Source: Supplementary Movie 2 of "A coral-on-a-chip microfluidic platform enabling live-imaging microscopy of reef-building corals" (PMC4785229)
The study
The authors detach single polyps from reef corals by slowly raising salinity, let these "micropropagates" settle on glass in a microfluidic channel, and use them for live microscopy of calcification, infection and bleaching.

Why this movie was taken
It is part of the calcification section. A settled, unlabelled Stylophora pistillata micropropagate (6 days old per the movie caption; the Fig. 3e legend says 48 h from explantation) was held under constant flow of filtered artificial seawater at 24 °C, with 12 h of light (500 µmol photons per m2 per s) and then 13 h of dark; the movie covers the dark period. Single greyscale panel, differential interference contrast, 40x long-working-distance objective (NA 0.6), no fluorescent marker. One frame every 10 min; printed clock 0 to 12 h 50 min. Scale bar 20 µm. The caption says that twitching dark circles are shadows of symbiotic algae (zooxanthellae) above the focal plane, and that changing background shading comes from sideways movement of coral tissue.

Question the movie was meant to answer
Does the mineral skeleton under living coral tissue change over these hours, and if so where, how fast and how evenly?

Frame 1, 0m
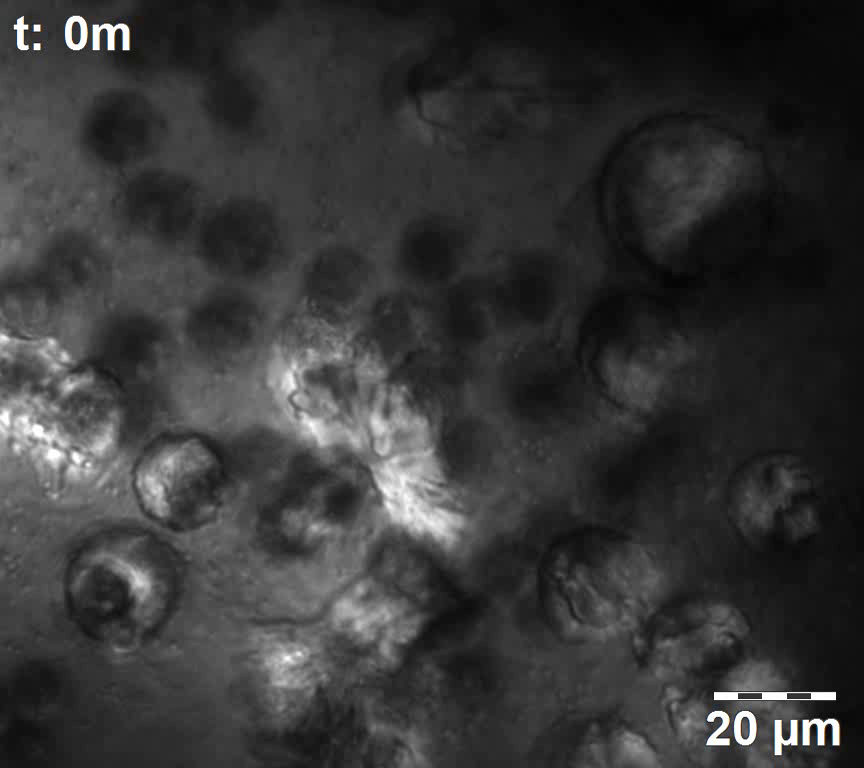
A young coral is laying down skeleton against the glass it has settled on. In corals generally, the calicoblastic epithelium, the basal cell layer facing the substrate, encloses a thin fluid-filled space, supplies it with calcium and inorganic carbon, removes protons to raise its pH and secretes an organic matrix, so that aragonite precipitates outside the cells. Symbiotic algae in the gastrodermis above supply photosynthate and oxygen by day. In the dark that supply stops and calcification usually slows, though it need not cease. This movie asks whether mineral is still added after 12 h of light, and whether all crystals gain alike.

Mineralization has clearly begun at many separate sites. Discrete rounded bodies, about 15 to 28 µm across, lie apart from one another with rough, textured interiors, probably individual crystal aggregates. Near the centre a larger bright mass spreads into a fan of fibres, as expected of aragonite needles radiating from a nucleation region, and other irregular patches lie beside it. The contrast comes from refractive index and probably birefringence, so brightness does not measure mineral amount. Algae throw soft shadows about 12 µm wide, showing that symbiont-bearing tissue covers the deposits. Their outlines now are the baseline; growth cannot yet be judged.

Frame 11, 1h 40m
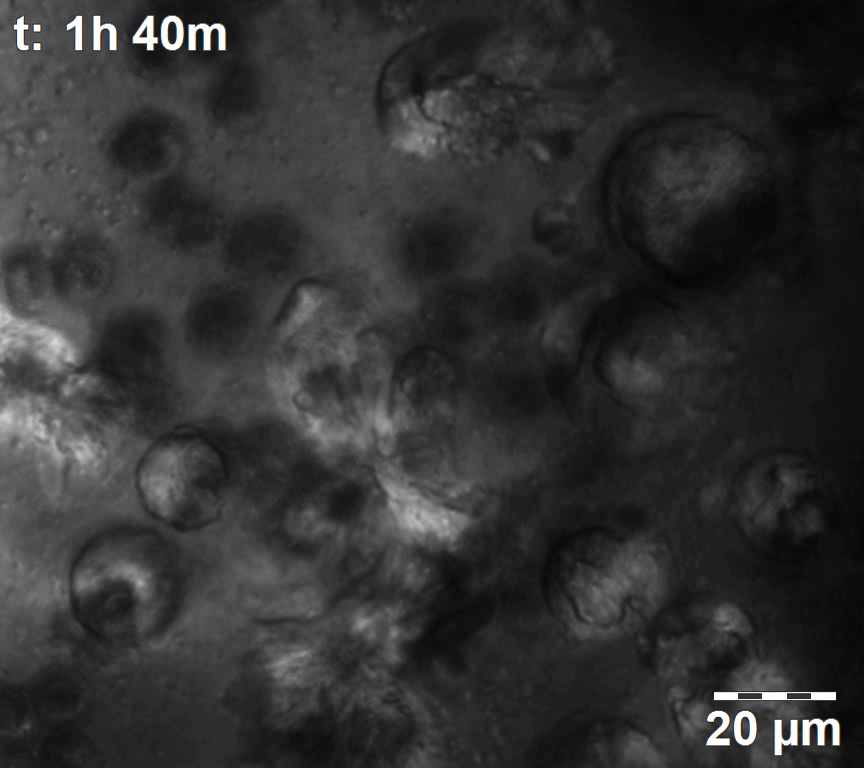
The coral is adding mineral in the dark at several separate faces while the smooth spheres stay idle. The central aggregate carries a crisp, angular edge opposite its fan by 40 min, and that edge then moves out by about 1.5 µm in an hour. The larger jump of its margin in the first 20 min came as an algal shadow lifted, so it was probably unmasking rather than growth. The patch at the upper margin extends an outward arc by roughly 2 µm, though the arc fades in and out. A small body, a speck at 30 min and about 6 to 7 µm wide now, sits beside the largest sphere and may be a new nucleus.

The rounded body adjoining the largest sphere also changes: a pale crystal appears on its flank and moves out at nearly 2 µm per hour, and a fibrous bundle spreads from its base by about 2 to 3 µm after 50 min. Meanwhile the largest and the two small spheres kept their outlines. Sites a few tens of µm apart therefore differ, probably because calicoblastic cells regulate fluid chemistry and matrix locally. These rates describe edges only, not mineral mass.

Algal shadows shifted by about 4 µm while the deposits held position, as expected of tissue sliding over glass-anchored skeleton.

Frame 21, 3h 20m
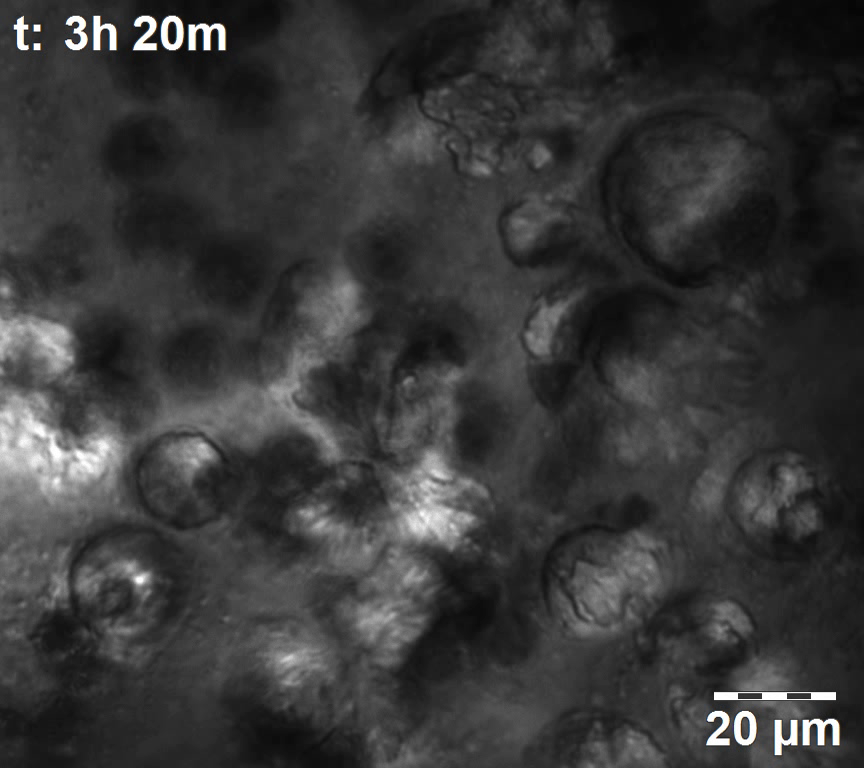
The coral keeps mineralizing in the dark, and the small body beside the largest sphere is now its clearest growth site. It has roughly doubled in width, from about 6 to 13 µm, and its free edge advanced in every view through tissue shading, which supports the earlier guess of a young, active deposit. Growth is directional: that edge moves away from the big neighbour at about 3.5 µm per hour. Just below, the facing facet of the flank crystal advanced by about 3 µm and sharpened. The central aggregate's leading end moved out about 3 µm and the upper patch's arc about 2 µm.

The rounded body adjoining the largest sphere is also spreading: the front of its fibrous bundle gained a further 2 µm or so toward the lower deposits, and a dark deposit there advances slowly to meet it. The largest and small spheres kept their outlines. Night-time supply is therefore not lacking across the tissue; probably ions and matrix reach some crystal faces better than others, though the spheres could be thickening unseen along the optical axis.

The fan and the patches below it changed texture and brightness, but these flicker with overlying tissue and do not prove mineral gain.

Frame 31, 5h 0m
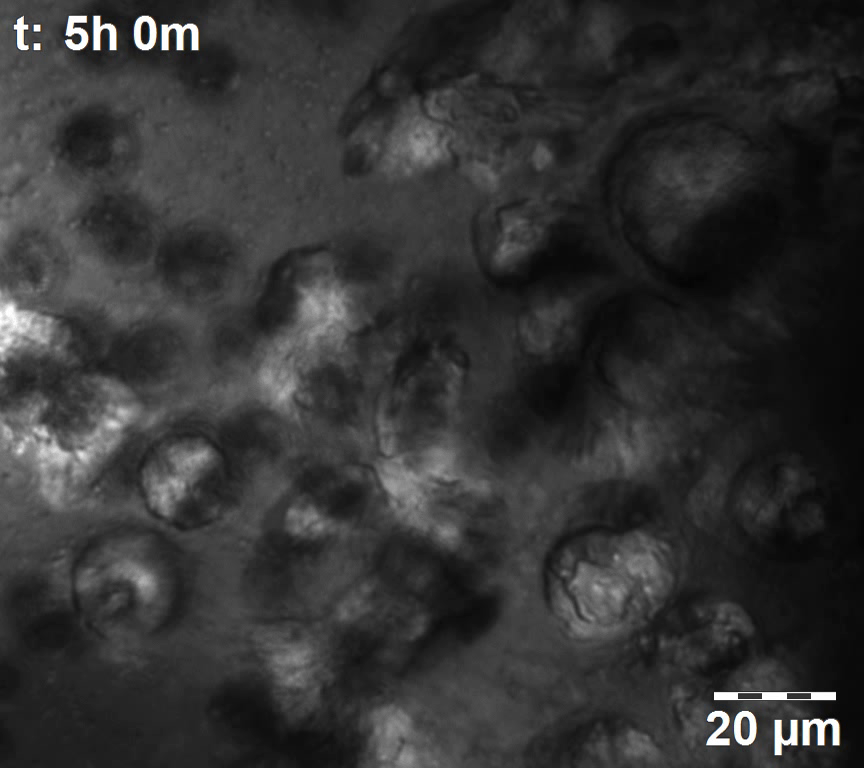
The coral keeps adding mineral five hours into the dark, and one pair of fronts has now met. The young deposit beside the largest sphere pushed its free edge out another 5 µm, at about 3 µm per hour, only slightly below its earlier pace. Its lower margin also advanced, so growth is broadening. The upper patch extended its arc by 3 to 4 µm into a blunt, defined end, which makes its earlier doubtful growth convincing. The central aggregate's leading end gained about 2 µm.

The fibrous bundle growing from the rounded body next to the largest sphere reached the dark deposit facing it at about 4h 30m, and the boundary between them has not moved since. Running into neighbouring mineral can therefore stop a face whatever its chemical supply. The flank crystal's facet slowed to well under 1 µm per hour for a less clear reason.

The algal shadows slid several µm back and forth while these edges only advanced, so tissue drift cannot explain the gain. The smooth spheres held their outlines despite large brightness swings.

Sustained dark growth probably runs on respiration, using stored photosynthate and oxygen from the flowing seawater to power ion transport.

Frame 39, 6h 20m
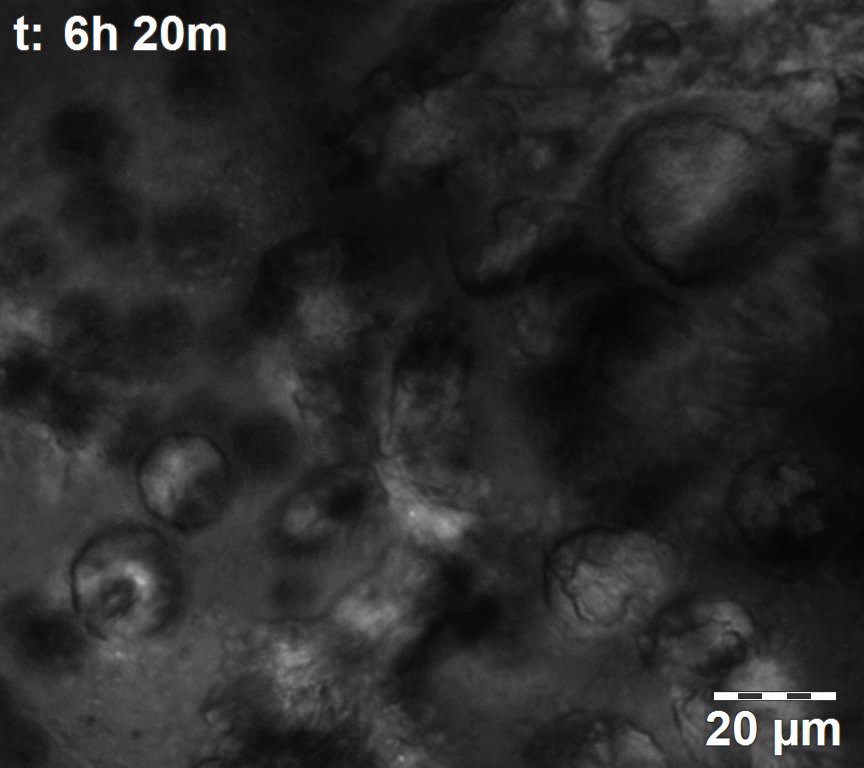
The coral still supplies several growing faces more than six hours into the dark. The young deposit beside the largest sphere moved its free edge out by about another 4 µm, in small, steady steps, near 3 µm per hour. Because its pace has not fallen, this site is probably not running down a short-lived reserve left from daylight. Metabolic CO2 could provide some of the carbon, while ion transport keeps the fluid supersaturated, but neither is visible here. Lateral spread could also outpace mass gain if the advancing edge is thin.

The upper patch's blunt end and the central aggregate's leading end each gained about 2 µm. Deep tissue shading blurs them at 6h 20m, but both advances were already visible in the clearer view 10 min before. The patch and the aggregate are thus approaching one another. The spheres again kept their outlines. A fine curved boundary below the fan sharpened and vanished repeatedly in one place, so it probably marks an existing margin seen through changing tissue rather than new growth.

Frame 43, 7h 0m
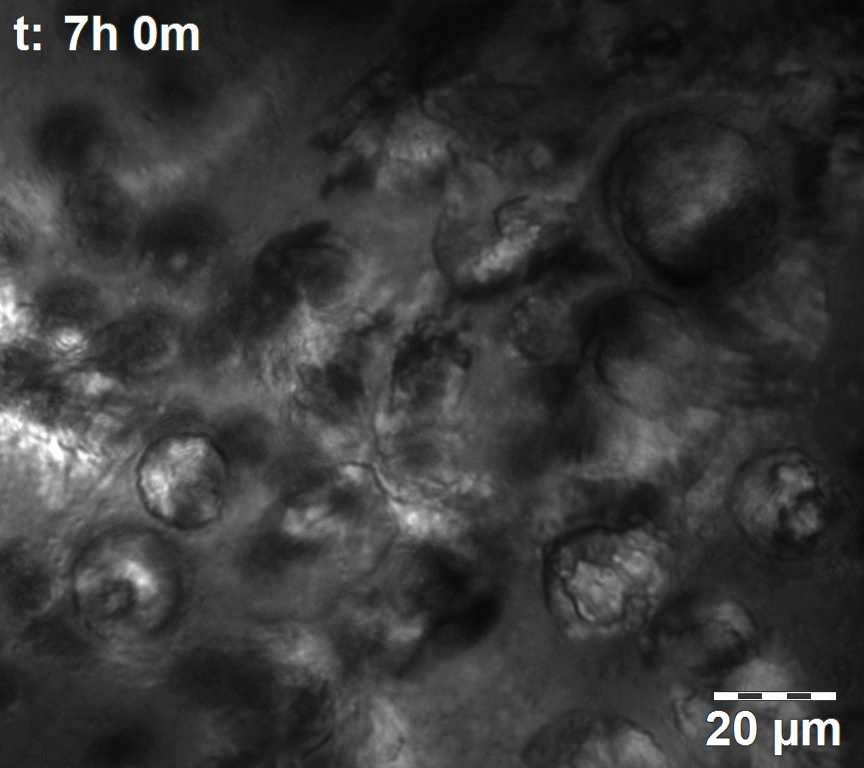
The coral keeps feeding the same faces seven hours into the dark. The young deposit beside the largest sphere moved its free edge another 2 µm or so away from that neighbour in 40 minutes, in small successive steps. This is a little over 3 µm per hour, no slower than before. The cells over this face are therefore probably still pumping ions, and its supply is not yet limited by the long absence of light.

The central aggregate's leading end gained 1 to 1.5 µm and the upper patch's outer end nearly 2 µm, continuing their earlier direction at about 2 and 3 µm per hour. Neither has paused. The spheres kept their outlines while tissue moving above them repeatedly dimmed and brightened their interiors.

A curved margin below the largest sphere cleared and then held its place, so it is probably an existing deposit newly visible through the tissue. The lobe beside the young deposit, toward the upper patch, is probably mineral: a pale grain about 4 µm wide there at 3h 40m has since roughly doubled in width, and the young deposit's margin now abuts it. The open space among these deposits is closing.

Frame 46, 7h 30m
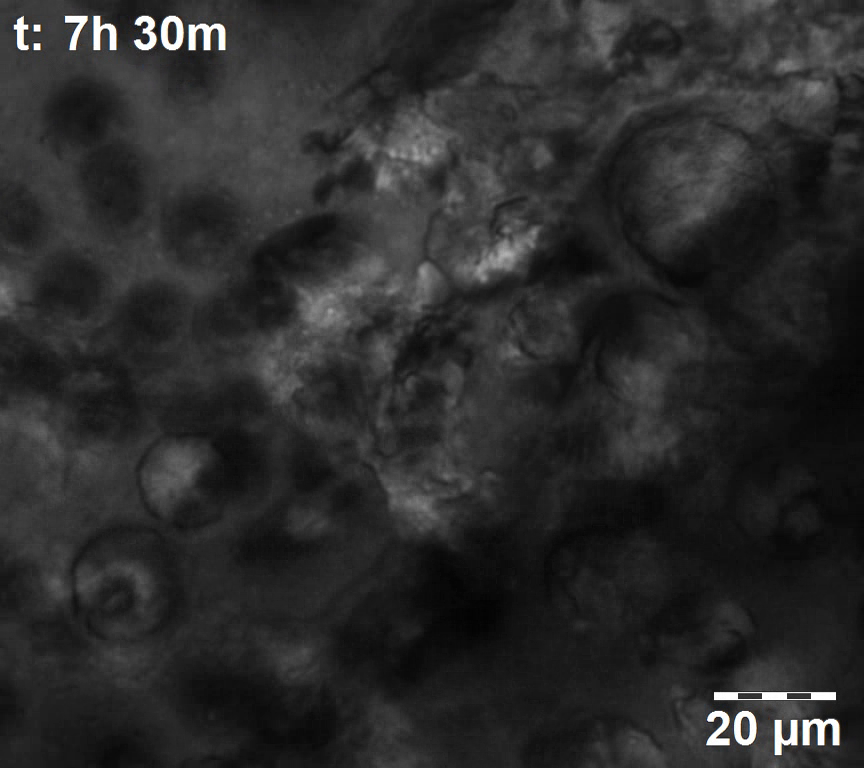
The coral keeps adding mineral at its favoured face seven and a half hours into the dark, and that face is running into its neighbour. The young deposit next to the largest sphere advanced its free edge by about another 1.5 to 2 µm in 30 minutes, within error of the earlier pace. At the lower corner of that edge, facing the central aggregate, a pointed body about 4 µm wide and 7 µm long now stands out. It was already a soft lobe against the deposit's margin at 7h 0m and 7h 10m, then sharpened at 7h 20m and held through changed shading. It lies where mineral from the central aggregate meets the young deposit, so it is probably an outgrowth of the aggregate squeezed along the contact rather than an isolated new nucleus.

The upper patch's outer end gained about 2 µm and the central aggregate's end about 1 µm. The lobe toward the upper patch persists without clear enlargement. The spheres kept their outlines. An algal shadow now covers half of one, and other deposits dimmed in place, so tissue shading, not dissolution, explains their fading.

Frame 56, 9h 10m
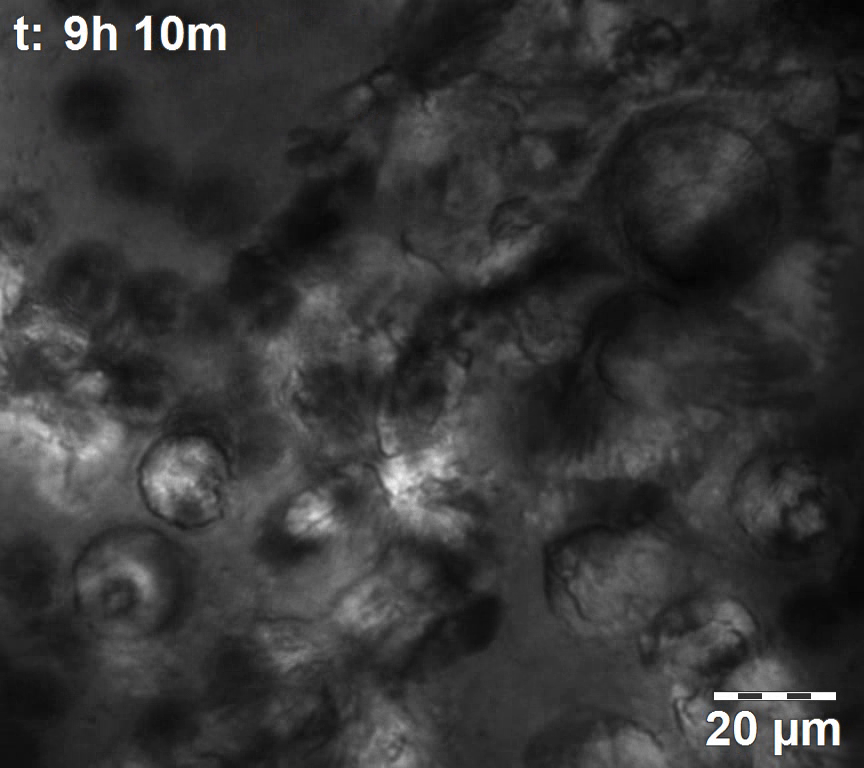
The coral is still adding mineral more than nine hours into the dark, but deposits that grew apart are now closing on one another, and faces stop where they touch. The young deposit's free edge kept moving at about 3.4 µm per hour until about 8h 30m, then almost halted on reaching mineral of the central aggregate: it gained 4 µm over the interval, hardly any of it in the last half hour. Loss of open space explains so sharp a stop better than failing supply. The pointed body at its corner persists as a bright tip along the contact line. The central aggregate's leading end met a limb of the upper patch by about 8h 20m and also stopped there.

Where space remains, growth goes on. The upper patch's outer end advanced about 3.5 µm, and the aggregate's outer side about 4 µm. The calicoblastic cells there are therefore probably still keeping the fluid supersaturated.

The smooth spheres kept their outlines. The deposits at the lower right cleared in place as tissue shading lifted. Near the small sphere, a granular patch flared at 8h 40m together with that sphere, both dimmed by 9h 0m, then brightened again. Such shared, reversible brightening points to a change in the overlying tissue or optics, not a burst of crystallization.

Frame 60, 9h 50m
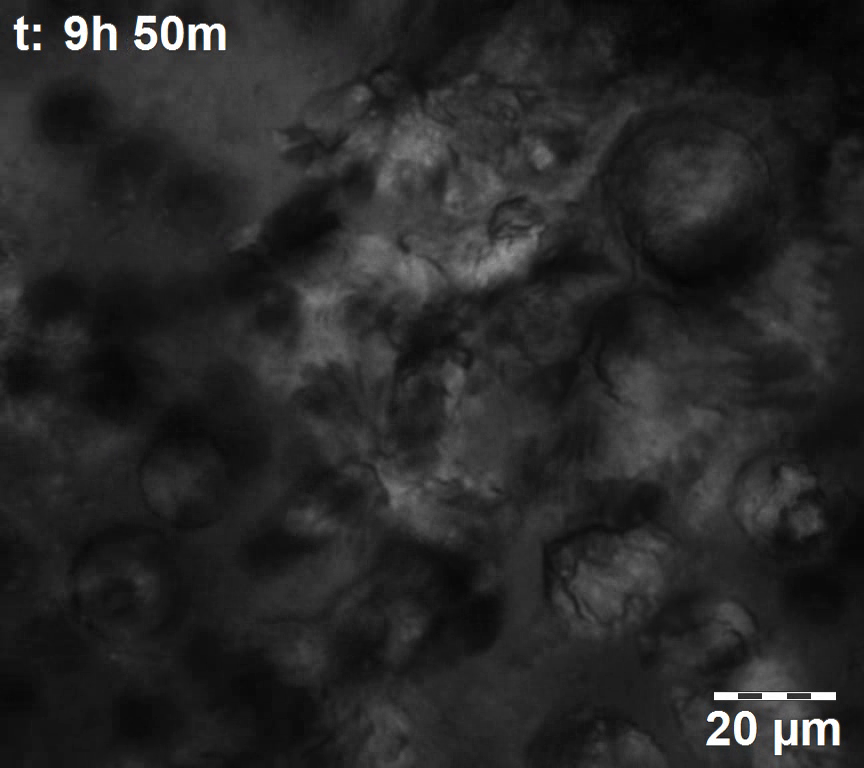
The coral's living cover changes most here, while the skeleton still grows only where it has room. The symbiont-bearing tissue probably shifts or thickens over the neighbouring small spheres: they brighten together at 9h 20m, the lower one dims sharply by 9h 30m while the upper dims less, and by 9h 50m both are deeply shaded. Their rims keep their size and position, so this is not dissolution. An algal shadow farther out slides about 4 µm, fitting continued contraction or flexing of the tissue; motion of the symbionts themselves is less likely to darken so broad an area.

The young deposit's free edge stays in place to within half a µm, where its earlier rate would have carried it about 2 µm, so its advance against the central aggregate has stopped. The upper patch's outer end moves on by 2 to 3 µm and now carries a small pale tip. A second pale tip begins to show on the free side of the central aggregate. Mineral addition has therefore not ceased in the dark; it continues at faces bordering open glass. Sharp interior lines in a lower deposit and a jagged edge across the fan come without outline growth, so probably reflect clearer viewing.

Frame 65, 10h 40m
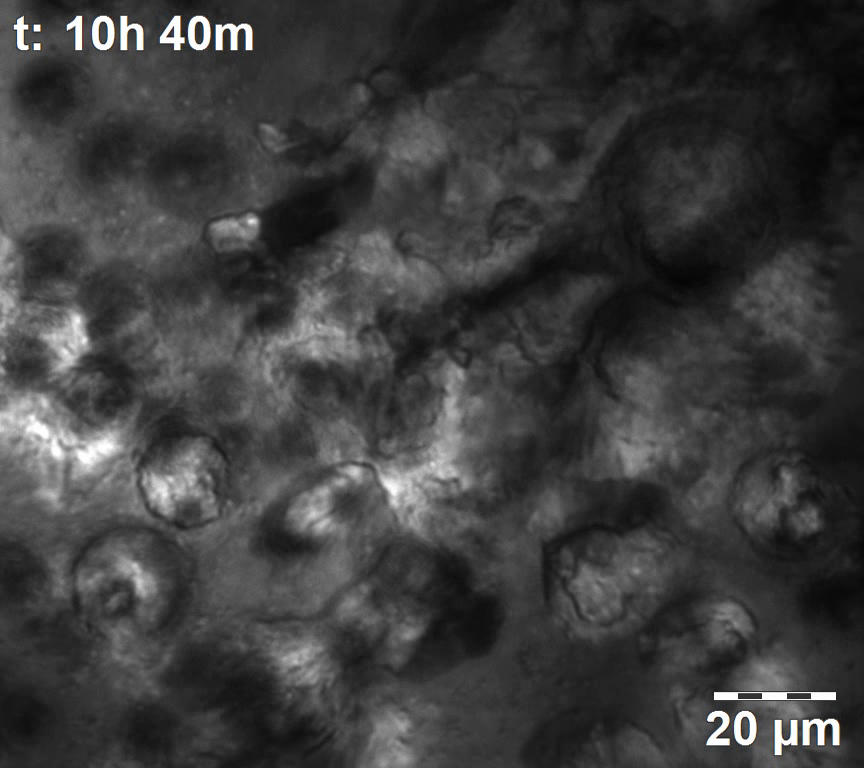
The coral is adding mineral at two faces on the outer flank of the upper deposits, away from the largest sphere, more than ten hours into the dark. A blunt crystal tip there, barely visible at 9h 50m, extends about 4 µm outward through successive clear views and now ends in a sharply bounded block roughly 9 µm long. It sits on the free side of the dark limb joining the central aggregate to the upper patch. A pointed neighbour, the outer end of the upper patch itself, gains about 2 µm. Clearing tissue could exaggerate both, but each tip lies farther out after repeated shading, so unmasking alone explains this poorly. Fluid enclosed by the calicoblastic cells is therefore probably still supersaturated at several sites.

The young deposit's contours clear and its edge stays fixed within a fraction of a µm, so it remains halted against its neighbour while open faces advance.

The two small spheres regain bright interiors with unchanged rims, about 15 and 18 µm across, confirming that their fading was shading, not dissolution. The granular patch beside them also flares by 10h 40m, while algal shadows shift up to 6 µm, so this again fits moving tissue rather than new crystal.

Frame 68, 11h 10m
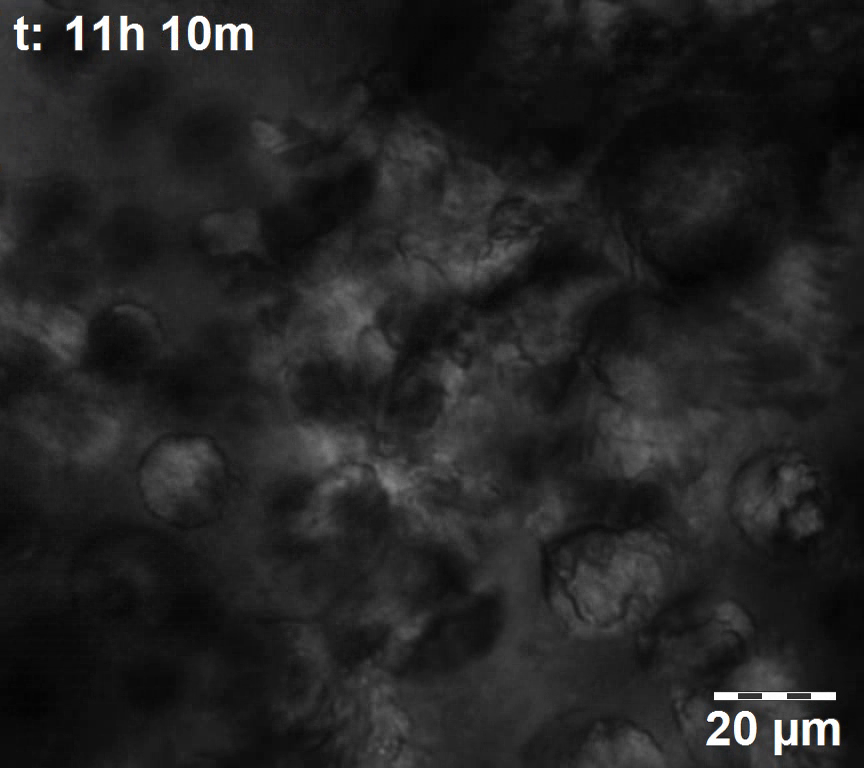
The coral probably keeps extending the two crystals on the outer flank of the upper deposits, eleven hours into the dark. The blunt block's free end moves out by roughly 1.5 µm, mostly by 11h 0m, and the pointed neighbour by about 1 µm. Each step is near reading error, but both tips hold their new positions and continue the earlier direction, consistent with calicoblastic fluid still supersaturated there. The young deposit's edge stays put against its neighbour.

Much of the living layer's view darkens by 11h 10m, most strongly around the small spheres. The upper one keeps its rim and the lower almost vanishes, while rounded bodies on the opposite flank stay as bright as before. Thicker or shifted tissue therefore explains this better than a dimmer lamp or dissolution.

Above the upper small sphere, a curved rim about 12 µm across clears at 10h 50m and stays put while an algal shadow slides about 5 µm onto it. That suggests a glass-anchored body, perhaps a small mineral sphere, though existing mineral newly unmasked is as likely as new growth.

